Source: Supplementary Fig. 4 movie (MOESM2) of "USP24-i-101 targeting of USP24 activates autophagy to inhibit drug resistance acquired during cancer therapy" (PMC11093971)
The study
The authors study USP24, an enzyme that removes ubiquitin from proteins, in human lung cancer cell lines, mice and patient samples. They inhibit, silence, mutate or overexpress it, and examine autophagy, genome integrity, cell division and drug resistance.

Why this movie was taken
It belongs to the part asking whether raised USP24 affects cell division. Live lung cancer cells overexpress USP24 fused to GFP (green). The line is not named for the movie; related experiments used A549. The red channel is not explained; it has the relief look of a transmitted-light image, so it probably shows all cells, but this is unsure. There is one panel and no control alongside. The printed clock runs from 0 to about 19 h 10 min; the frame interval is not stated. The scale bar is marked 30, presumably µm.

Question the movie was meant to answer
How do cells carrying GFP-USP24 behave over these hours, and if any divide, how does division proceed and how long does it take?

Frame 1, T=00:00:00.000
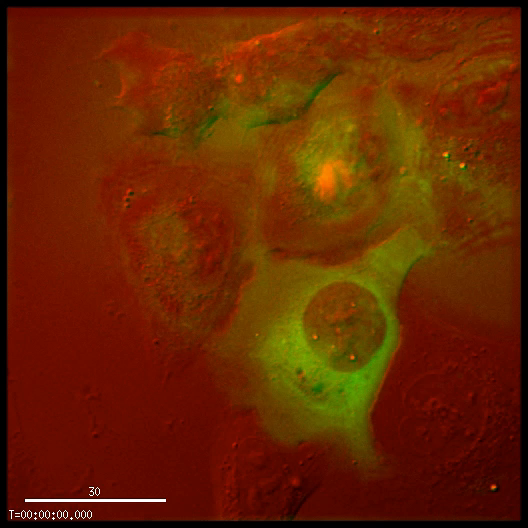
These are adherent human lung cancer cells, some carrying extra USP24 fused to GFP. USP24 strips ubiquitin from target proteins, sparing many from the proteasome. Division depends on timed ubiquitination: in other human cells, the APC/C tags securin and cyclin B for destruction once chromosomes are attached to the spindle, allowing sister chromatids to part and the cell to exit mitosis. Excess deubiquitinase could therefore disturb mitotic timing or accuracy, and the movie probes this by following expressing cells for 19 hours.

The brightest cell is in interphase: it is spread, with extensions reaching between its neighbours, and its nucleus, about 17 µm across, is round and sharply bounded. GFP-USP24 fills the cytoplasm but is largely kept out of the nucleus, so the envelope is intact. A fusion of roughly 320 kDa is too large to diffuse through nuclear pores, whereas free GFP would enter, so the signal is probably mostly intact fusion. Small cytoplasmic patches that exclude it are probably vesicles or other organelles. If this cell enters mitosis, GFP should flood the nuclear space.

The cell above carries less diffuse GFP around a bright, compact mass of unknown identity. Other neighbours show little or no GFP, offering only an informal comparison.

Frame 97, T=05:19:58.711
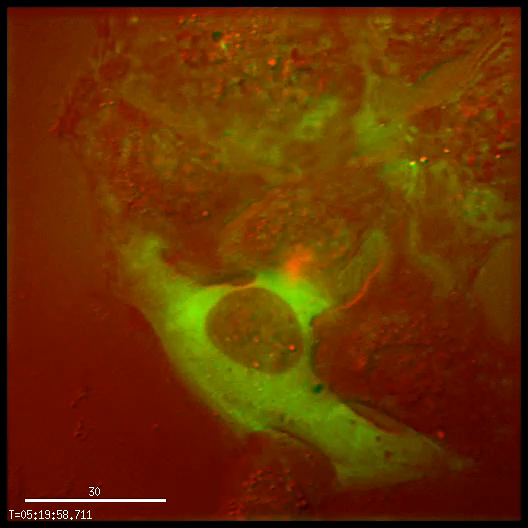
The GFP-USP24 cell stays in interphase for these five hours, crawling and reshaping without starting division. It never rounds up, and the nucleus still excludes the fusion behind a sharp border, so the envelope has held. The cell withdraws its arm from between its neighbours within the first hour and extends a tail toward the lower right. At about 3 h 50 min that tail empties of cytoplasm, leaving thin strands behind, then refills by 4 h 20 min, while a new arm grows toward the upper left and the nucleus shifts roughly 20 µm left. Actin-driven protrusion and myosin contraction probably power this. High USP24 has therefore not stopped motility here.

The nucleus has gone from nearly round to oval with a slightly larger outline; spreading tension, flattening or growth before division could each explain this. The bright mass beside the upper cell's nucleus has moved down against the expressing cell. It stays blurred beside sharp nuclear detail, so it may be something resting on the cells rather than part of either.

The darkest patch stays put while the cell moves past it, so it is probably an optical blemish rather than a vesicle.

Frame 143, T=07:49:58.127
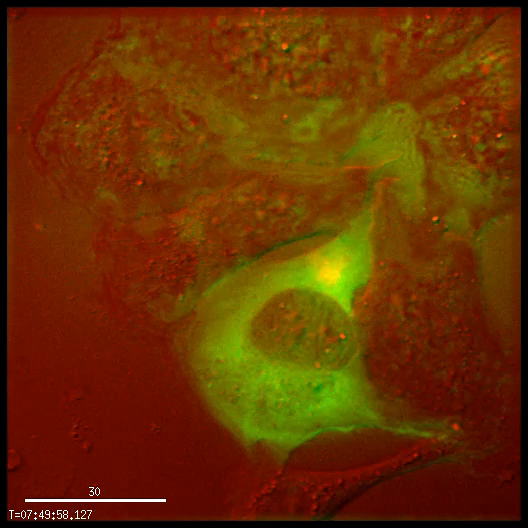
The GFP-USP24 cell is still in interphase at 7 h 50 min and has reorganised its polarity rather than started division. Its upper-left arm is gone by about 7 h, while a new extension grows between the neighbours toward the upper right and its lower-right extension thins to a narrow strand. The nucleus follows by about 10 µm to the right, partly in a late step, which probably reflects cytoskeletal forces coupling it to the changing cell shape. The cytoplasm veils part of the nucleus at about 7 h 20 min, but fusion exclusion is clear again by 7 h 50 min, so overlap or focus fits better than envelope breakdown. The stationary dark patch further supports a blemish.

The bright mass crosses the border between the two cells without disturbing it and now overlies the expressing cell. Debris or a dead cell stuck to the upper surfaces would behave this way, although uptake is not excluded. Its brighter look over this cell does not show USP24 recruitment.

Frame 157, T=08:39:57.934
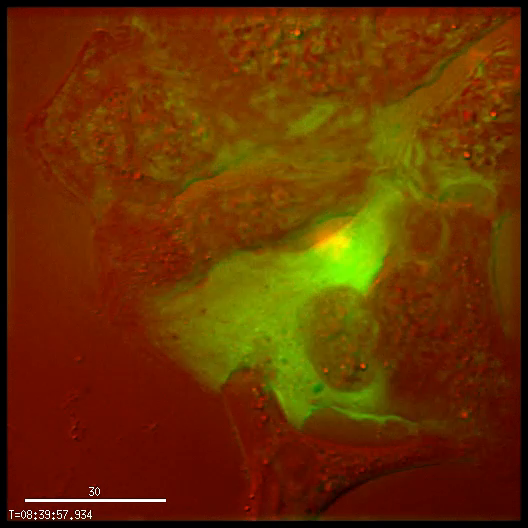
The GFP-USP24 cell remains in interphase and shifts its body again, now spreading thinly to the left while its lower margin withdraws. The upper-left edge advances into a broad, dimmer sheet as GFP brightens in the neck above the nucleus. The cytoplasm has probably thinned in the sheet and piled up in the neck, since this signal depends on cell thickness as well as USP24 amount.

From about 8 h, a GFP-poor neighbour pushes a granule-carrying process into the lower edge, deepening a notch by roughly 10 µm. The neighbour may displace the expressing cell, or fill space as it retracts; contact-induced retraction could link the two.

The nucleus moves about 7 µm right and its long axis turns from nearly horizontal to nearly vertical, probably following cytoskeletal forces. It looks hazier but still excludes the fusion, and the cell has not rounded, so mitosis has not begun. The bright mass now straddles the upper border, leaving its ownership unresolved.

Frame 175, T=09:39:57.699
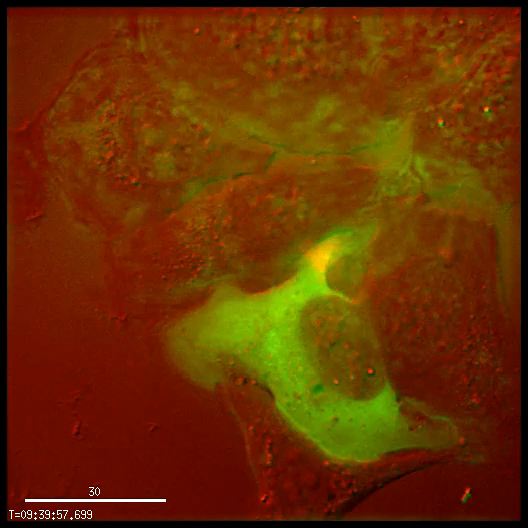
The GFP-USP24 cell reverses its lower retraction and shifts its spreading toward the lower right, still in interphase. Between about 8 h 50 min and 9 h, the lower margin pushes out as a smooth, curved sheet, then continues between two GFP-poor neighbours. Cytoplasm carrying the fusion fills this sheet, probably driven by actin assembly at its edge.

Over the following 40 minutes, the upper neck loses its bright bulk and narrows to a thin bridge, while the left edge pulls back late by a few micrometres. Actomyosin contraction probably moves cytoplasm from the neck into the body and new front. A rounded, GFP-poor space cuts into the neck; a neighbour's process or a large vacuole could explain it.

The bright mass stays at the neck's tip as the neck thins, suggesting attachment to this cell without settling ownership. The nucleus shifts only slightly and its border sharpens again, supporting overlap or focus as the cause of the earlier haze.

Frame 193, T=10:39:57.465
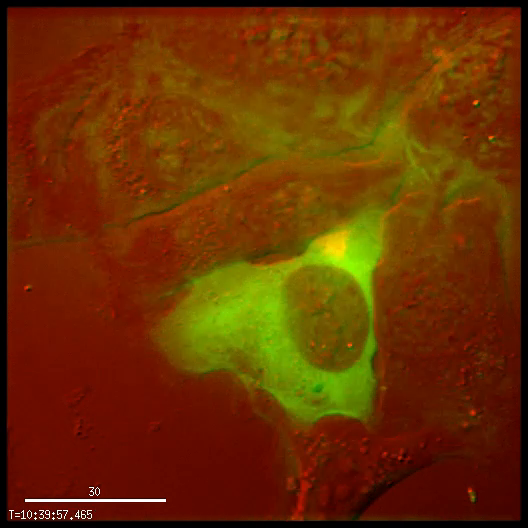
The GFP-USP24 cell abandons its lower-right front and moves back toward the upper neck, still in interphase. Its left sheet withdraws by 10 h and respreads by 10 h 20 min, while the lower-right extension pulls in. By 10 h 40 min the lower margin has retreated about 9 µm and become concave around a granule-rich neighbour, and cytoplasm fills the neck. Contraction at the rear probably helps drive cytoplasm into the neck, though the neighbour may also push.

The GFP-poor space in the neck narrows, then disappears by 10 h 30 min. Refilling of a gap or very thin region seems more likely than vacuole collapse. The bright mass now has GFP cytoplasm around much of it in projection, but it stays blurred while the nuclear border beside it is sharp, so it may simply lie on top of the neck.

The nucleus follows by about 7 µm toward the neck, mostly late, and becomes a broader oval. Its sharp exclusion of the fusion shows that the envelope remains intact. This shortening of the cell is therefore a repolarisation, with no sign yet of mitotic entry.

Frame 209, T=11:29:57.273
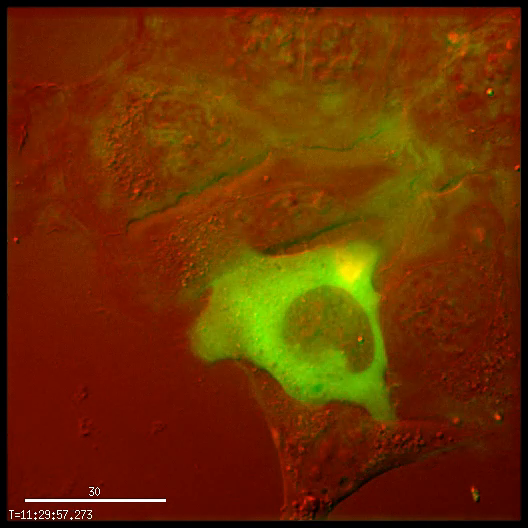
The GFP-USP24 cell contracts into a more compact body, but has not visibly entered mitosis. Its left sheet withdraws by about 8 µm. The notch in its lower margin fills by 11 h 20 min, and a short, pointed tail then remains at the lower right. The upper neck stays extended until 11 h 20 min, then pulls back by 11 h 30 min, probably as adhesions release under actomyosin tension. GFP brightens as the cytoplasm gathers, which fits thickening without requiring more USP24.

In that same last step, the nucleus drops about 5 µm from the neck and cytoplasm covers or presses into its lower side, leaving a bean-shaped outline. Mechanical indentation or overlap from the thickened cytoplasm is likely. Compaction and microtubule pulling on the envelope before division could also explain it, but the fusion remains excluded from most of the nucleus, with a signal still a little under half that of the cytoplasm, so general envelope breakdown is not evident.

The bright mass is drawn back with the neck, as either an inclusion or debris stuck to the cell's upper surface would be.

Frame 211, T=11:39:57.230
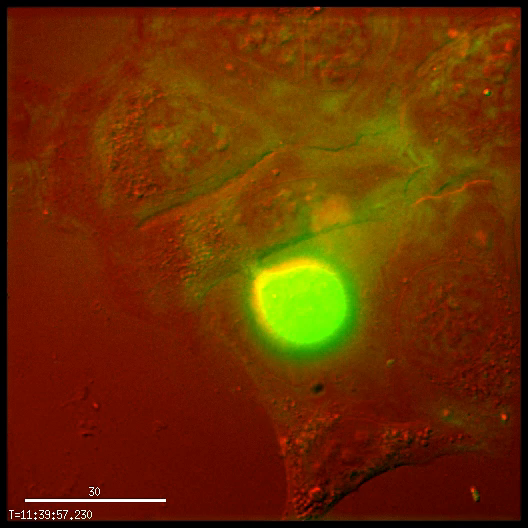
The GFP-USP24 cell has very probably entered mitosis: within ten minutes it pulls in all its extensions and becomes a smooth, compact ball about 20 µm across. In other animal cells, Cdk1 drives this rounding by loosening adhesions, while RhoA and myosin stiffen the cortex against rising internal pressure. The nuclear void is gone and the fusion fills the whole profile, as expected once envelope breakdown lets cytoplasm in. However, the cell is now thick and its signal near saturation, so glare could hide a remaining nucleus. Gathering the same cytoplasm into a taller body explains the brightening without new USP24.

Stress or detachment before death could also round a cell, but there is no blebbing or fragmentation. In hindsight, the bean-shaped nucleus fits prophase envelope deformation better. Chromosomes are unlabelled, so the stage is unknown; mitotic timing starts at about 11 h 30–40 min.

The bright mass is left behind as a dim, blurred patch over the upper neighbour. It separates from the rounding cell without a visible tether, so it was probably resting on the cell rather than part of it.

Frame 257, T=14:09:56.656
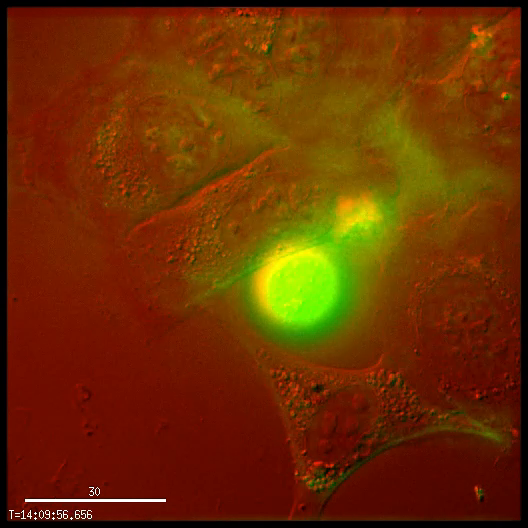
The GFP-USP24 cell stays rounded for about two and a half hours without dividing, so if this is mitosis, it is stalled or severely prolonged. Many human cancer lines usually reach anaphase within about an hour of rounding, but this ball never elongates or furrows. It shifts a few micrometres toward the upper neighbour and looks slightly narrower, which rising or a focus change could explain.

Excess USP24 may be protecting a mitotic brake: in earlier work on A549 cells, USP24 removed ubiquitin from securin, and GFP-USP24 expression raised the share of cells in metaphase (PMC5454318). A spindle checkpoint blocking APC/C, light damage or overexpression stress are alternatives, and one cell without a control cannot separate them. The outline stays smooth without blebbing, which argues against overt apoptosis, though a quietly dying cell is possible.

The lower neighbour spreads beneath the ball, forming a curved margin in vacated space, so neighbours remain active. The bright mass stays outside the ball and by about 12 h 50 min comes into focus as a granular clump roughly 10 µm across over the upper neighbour, which fits debris or a dead cell lying on the layer.

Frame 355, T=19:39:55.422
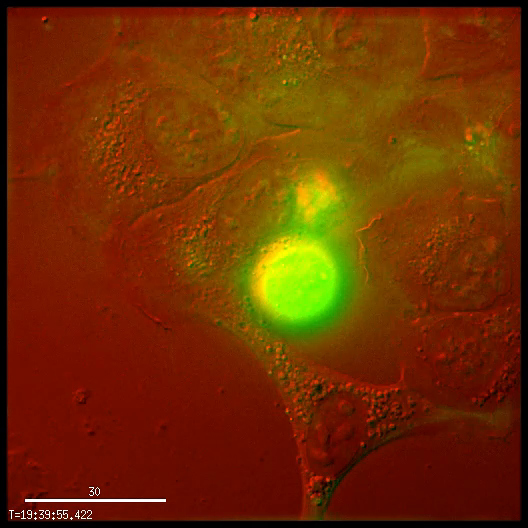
The GFP-poor neighbour to the right completes a rapid division while the GFP-USP24 cell stays a single ball, now rounded for about eight hours. The neighbour is still flat at 15 h 50 min, draws in by 16 h and is a sphere by 16 h 10 min. A band across its middle at 16 h 20 to 16 h 30 min is probably its metaphase plate, and at 16 h 40 min a deep furrow separates two halves, each with its own band. Rounding to cleavage therefore takes about 40 to 50 min. The daughters begin respreading by 17 h and are nearly flat by 17 h 20 min, as expected once APC/C activity ends mitosis and adhesions rebuild.

This neighbour makes general culture or illumination failure unlikely, though GFP could sensitise the expressing cell to light. A prolonged mitotic arrest fits best, perhaps through USP24-stabilised substrates or a sustained checkpoint. With chromosomes unlabelled, quiet death is not excluded, but the ball keeps its smooth edge and its GFP, so it has not overtly lysed. One pair of cells cannot establish causation.

The granular bright mass drifts about 9 µm over the upper neighbour but never joins the ball.

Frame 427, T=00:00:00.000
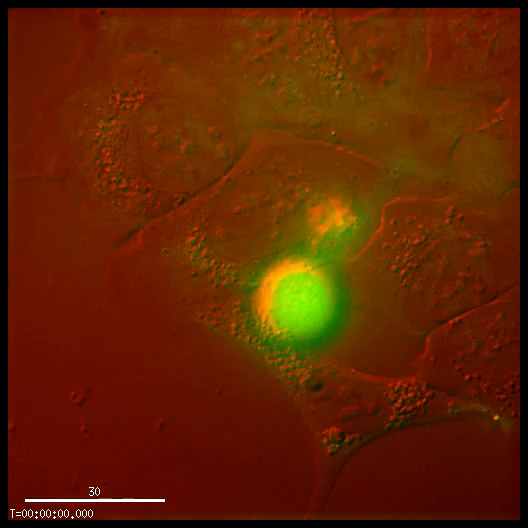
The GFP-USP24 cell remains a single smooth ball without elongating or furrowing, still rounded at 23 h 30 min, about 11 h 50 min after rounding, and again when the clock restarts. A faint line crosses the ball at about 20 h 20 min to 21 h 40 min, but the outline never indents, so an overlapping neighbour's edge is likelier than cleavage.

The restart is apparently a second recording after a gap of unknown length, probably short because the neighbours have barely moved. The ball is abruptly dimmer and looks slightly smaller, but the surroundings dim too, so new exposure or focus explains this better than loss of the fusion. With less glare, the fusion still fills the profile without a visible nuclear void, which supports an open envelope and mitotic arrest, although blur could conceal a nucleus and a quietly dying cell is possible.

Neighbours keep reshaping their margins, and the divided neighbour's daughters stay spread, so the prolonged rounding remains specific to this cell here, with USP24's role unproven.

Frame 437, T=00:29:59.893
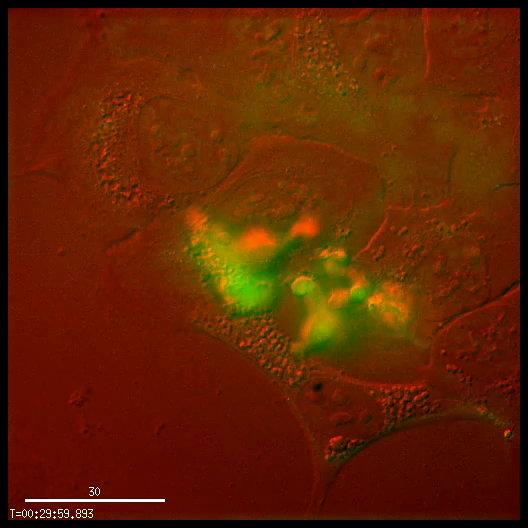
The GFP-USP24 cell abruptly ends its long rounding in violent shape change, without a normal furrow. Ten minutes after the clock restarts it is still a ball about 16 µm across. At 20 min only a lobed body roughly 9 by 12 µm remains in focus, with blurred bulges rising over the right-hand neighbour. Ten minutes later, irregular masses and rounded lobes about 3 to 5 µm across spread over some 45 µm.

Two readings compete. In apoptosis, caspase-cleaved ROCK1 drives myosin contraction and membrane blebbing in other cells. An abortive or multipolar mitotic exit, with unrestrained cortical contraction, could also throw the cell into lobes; no two matched daughters appear. Several pieces still hold the fusion, so their membranes are probably sealed. Chromosomes and caspases are unlabelled.

Neighbours keep their margins and granules, so the disturbance is local, though USP24 causation remains unproven. The separate bright mass sits beside the lobed body at 20 min. By 30 min a granular patch of similar size and brightness lies over the right-hand neighbour, about 17 µm away, so it was probably swept aside rather than produced here.

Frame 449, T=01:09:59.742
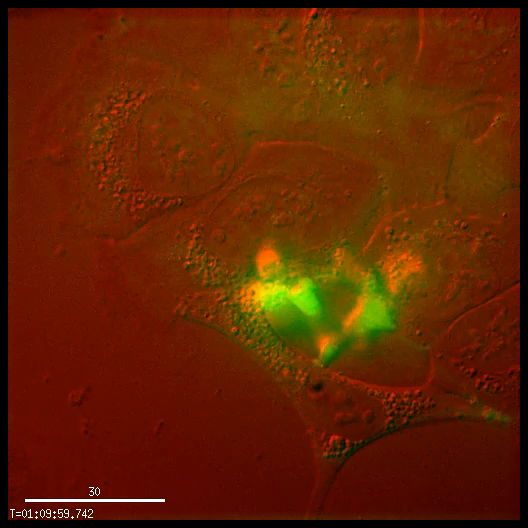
The GFP-USP24 cell keeps reshaping violently for 40 minutes, so its break-up is a continuing, active process rather than a single burst. At 40 min on the restarted clock, one part is a cluster of small lobes, while another is a smooth, hooked body curled around an oval piece about 5 µm across. Ten minutes later the hook has gone, and by 1 h 10 min the GFP-rich material has gathered into two irregular groups about 30 µm across together, linked by strands. Actomyosin contraction probably drives this, and many of the scattered pieces are probably still tethered.

Smooth-edged lobes keep bright fusion, so much of the membrane still seems sealed, which argues against lysis. Apoptotic blebbing and a prolonged, disordered mitotic exit both remain possible; gathering into two linked groups hints at partition, but no piece yet flattens or shows a nucleus.

The granular bright mass shifts about 10 µm over the right-hand neighbour, apparently carried by the movement beside it. Neighbours remain spread and intact, so the disturbance stays confined to this cell.

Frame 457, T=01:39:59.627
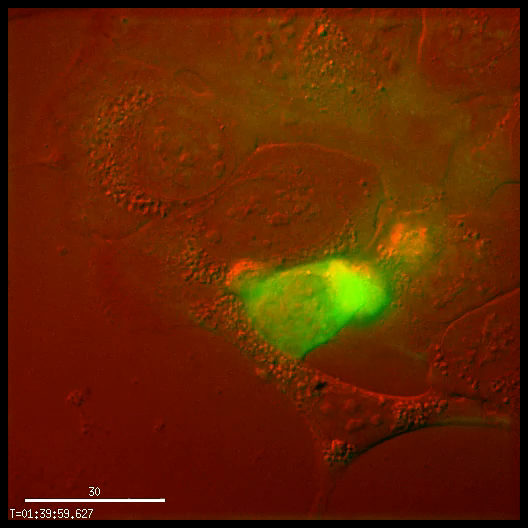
The GFP-USP24 material pulls back together and respreads, so this looks more like a cell surviving a turbulent, abnormal mitotic exit than one dying. By 1 h 20 min much of it forms a smooth, bilobed body about 18 µm long beside smaller lobes, and at 1 h 30 min a cleft marks off two unequal bodies. By 1 h 40 min they form an angular whole about 32 µm long, its flatter part stretched between neighbours and a thick, bright lobe about 12 µm across at the other end. Falling Cdk1 activity probably lets cortical contraction ease and adhesions rebuild, as in normal mitotic exit. A549 cells arrested in mitosis by a kinesin-5 inhibitor also tend to slip out alive after many hours (PMC3006339).

Mitotic slippage or failed cytokinesis could leave one cell, whereas unequal, overlapping daughters could also explain the two parts. No clear GFP-excluding nucleus has returned, so nuclear reassembly is unconfirmed. Swelling of a dying cell remains possible, but taut edges and retained fusion argue against lysis. The granular bright mass stays outside the respreading cell.

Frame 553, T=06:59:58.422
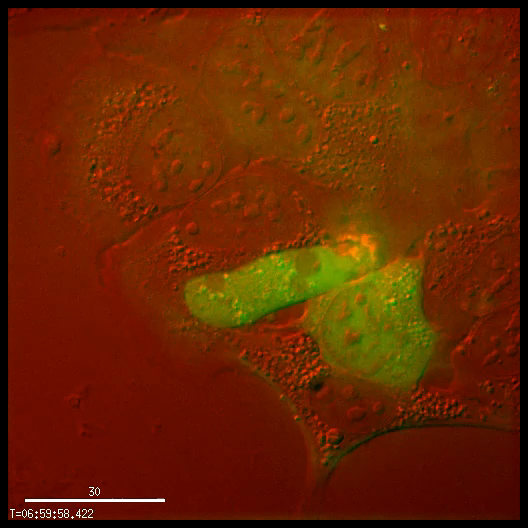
The GFP-USP24 cell survives and leaves at least two very unequal daughters, so its long mitosis probably ended in badly uneven chromosome segregation. By 2 h a border separates a domed body from a flat one, both GFP-filled. The larger, flat daughter has one broad nucleus with several nucleoli, a sign of return to interphase. Its nucleus excludes the fusion at 2 h 30 min, but matches the nearby cytoplasm by about 4 h 40 min and is slightly brighter by 7 h; trapped fusion, GFP-bearing fragments, a leaky envelope or thinning cytoplasm could explain this.

The elongated partner holds several round, GFP-excluding compartments about 3 to 8 µm across instead of one large nucleus. The largest contains a nucleolus-like body, so these are probably micronuclei rather than vacuoles. Between 6 h 10 min and 6 h 20 min the largest loses its exclusion at once, its signal rising from about 0.6 of the cytoplasm to equal it, while its neighbours stay dark. Abrupt envelope rupture fits best, as is frequent for micronuclei in other cells (PMC8080619).

A GFP-poor gap opens between the daughters after 6 h and widens by 7 h, though one end still overlaps; this supports completed cytokinesis. The granular mass at their junction is probably the clump already present before mitosis, so it need not be a third product. USP24's causal role remains untested here.

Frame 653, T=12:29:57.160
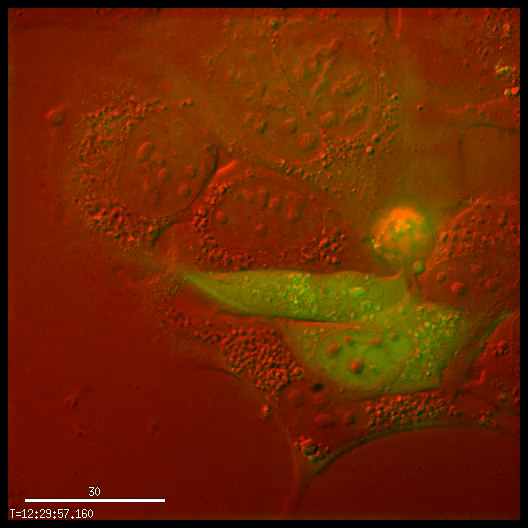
Both GFP-filled daughters stay alive and motile and do not divide again, but only the lower one has a clear interphase nucleus. It draws its upper margin away from its partner by 7 h 40 min, and the two are back in broad contact by 10 h 40 min. A distinct border at 11 h 40 min suggests that the blurred junction now is overlap rather than fusion, though a residual bridge is possible.

The lower daughter's nucleus now holds more GFP signal than nearby cytoplasm, roughly 1.2 to 1.6 times through most of this period, with nucleoli left dark. Slow import, GFP-bearing fragments or a leaky envelope could explain this; cell thickness also affects the ratio.

The elongated daughter tapers between neighbours, and its remaining GFP-excluding compartments fill in gradually: one near its right end goes from about 0.8 of the cytoplasm at 7 h to equal it at about 8 h 20 min. This slower filling differs from the abrupt loss of the largest compartment and resembles the change in the partner's nucleus, although rupture or masking cytoplasm is possible. The cell may lack a substantial nucleus.

The granular mass rounds into a ball about 13 µm across and lifts away from the elongated daughter after 11 h 40 min, fitting loosely attached debris or an old dead cell.

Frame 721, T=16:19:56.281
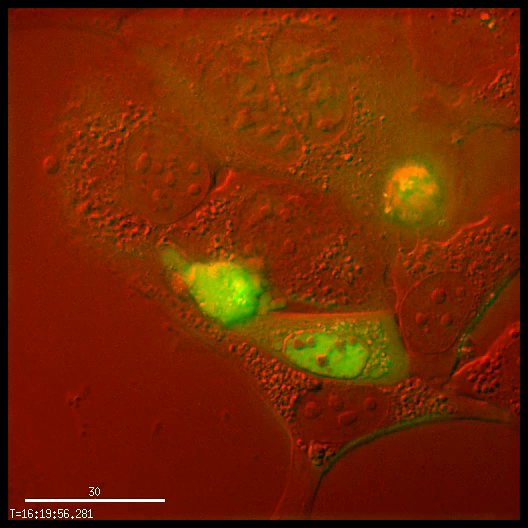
The elongated GFP-filled daughter probably dies: still a long strip at 16 h, it begins to draw in at 16 h 10 min and by 16 h 20 min has collapsed into a bright, lobed mass about 15 µm across, with small bulges and a residual tail. Blebbing contraction after an abnormal division fits apoptosis, and a cell lacking a working nucleus could fail this way, though mitotic rounding or another violent contraction cannot yet be excluded. Before this, from about 14 h 30 min, a round body about 3 µm across among its granules becomes conspicuous, reaching roughly 1.7 times the cytoplasmic signal by 15 h 50 min. It may be a micronucleus gaining the fusion, but an autolysosome or aggregate would look similar. Its partner stays flat with its own taut margin, strengthening the case for completed cytokinesis.

The surviving daughter's nucleus becomes clearly brighter than its cytoplasm by about 13 h 50 min and stays so, about 1.6 to 1.8 times, with dark nucleoli and a sharp border. The nuclear signal itself rises, so import or entry of GFP fragments fits better than trapping during reassembly, although the nucleus also becomes smaller and compaction may contribute.

This daughter's pointed process reaches the rounded mass at 13 h 10 min and is gone by 13 h 50 min, probably a passing adhesion. The mass stays rounded, consistent with debris or an old dead cell.

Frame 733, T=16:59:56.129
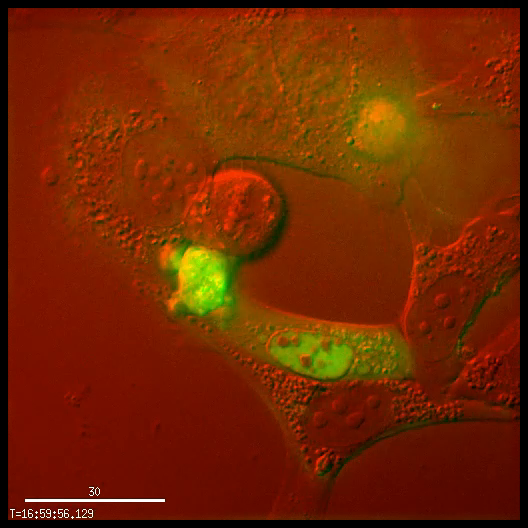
A GFP-poor neighbour now enters mitosis beside the collapsed daughter, an informal comparison for the long-arrested cell. It is flat but releasing its lower margin at 16 h 30 min, is pulled into a thick oval by 16 h 40 min, and is a ball about 18 µm across by 17 h. Its retreat leaves a bare space bordered by the other cells. A ridge across its middle, visible from about 16 h 50 min, is probably chromosomes gathering at a metaphase plate, though they are unlabelled. Illumination and culture still allow mitotic entry here.

The collapsed GFP-filled daughter stays compact and keeps budding lobes, with several around its edge by 17 h and no plate or furrow, which favours apoptosis over mitotic rounding. Its partner remains spread, with a smooth, taut upper edge and a GFP-rich nucleus, so it is still in interphase.

The rounded mass holds its position until 16 h 50 min, then jumps about 16 µm and blurs as the margin of the large upper cell begins to withdraw, as expected of debris stuck to that cell.

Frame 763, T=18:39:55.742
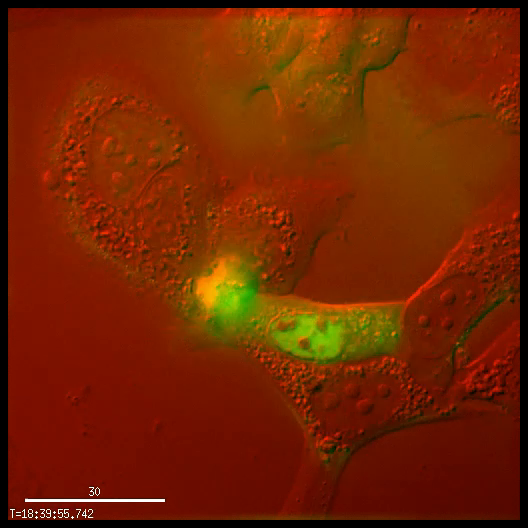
The GFP-poor neighbour beside the collapsed daughter completes a normal-looking division, sharpening the contrast with the long-arrested GFP-USP24 cell. Its ridge stays central until at least 17 h 30 min, as expected of a metaphase plate, and by 17 h 50 min two daughters lie on either side of it. Both respread by 18 h 40 min. Rounding to cleavage takes roughly 70 min, against about 12 h for the expressing cell, though one comparison still cannot establish causation.

The large upper cell, with low GFP signal and apparently two abutting nuclei beforehand, retracts at 17 h 10 min, forms a ball nearly 30 µm across by 17 h 40 min, breaks into at least three lobes by 18 h 20 to 18 h 30 min and then respreads. This is probably another mitosis, and the lobes suggest a multipolar exit from a binucleate cell, but it lies partly out of view, so the daughter number is uncertain. Because it expresses little GFP, an irregular exit here need not depend on high USP24. The rounded mass is dragged with it and soon lost from view.

The collapsed GFP daughter buds more discrete lobes, then becomes a blurred clump without respreading, strengthening the case for apoptosis. Its partner stays in interphase.

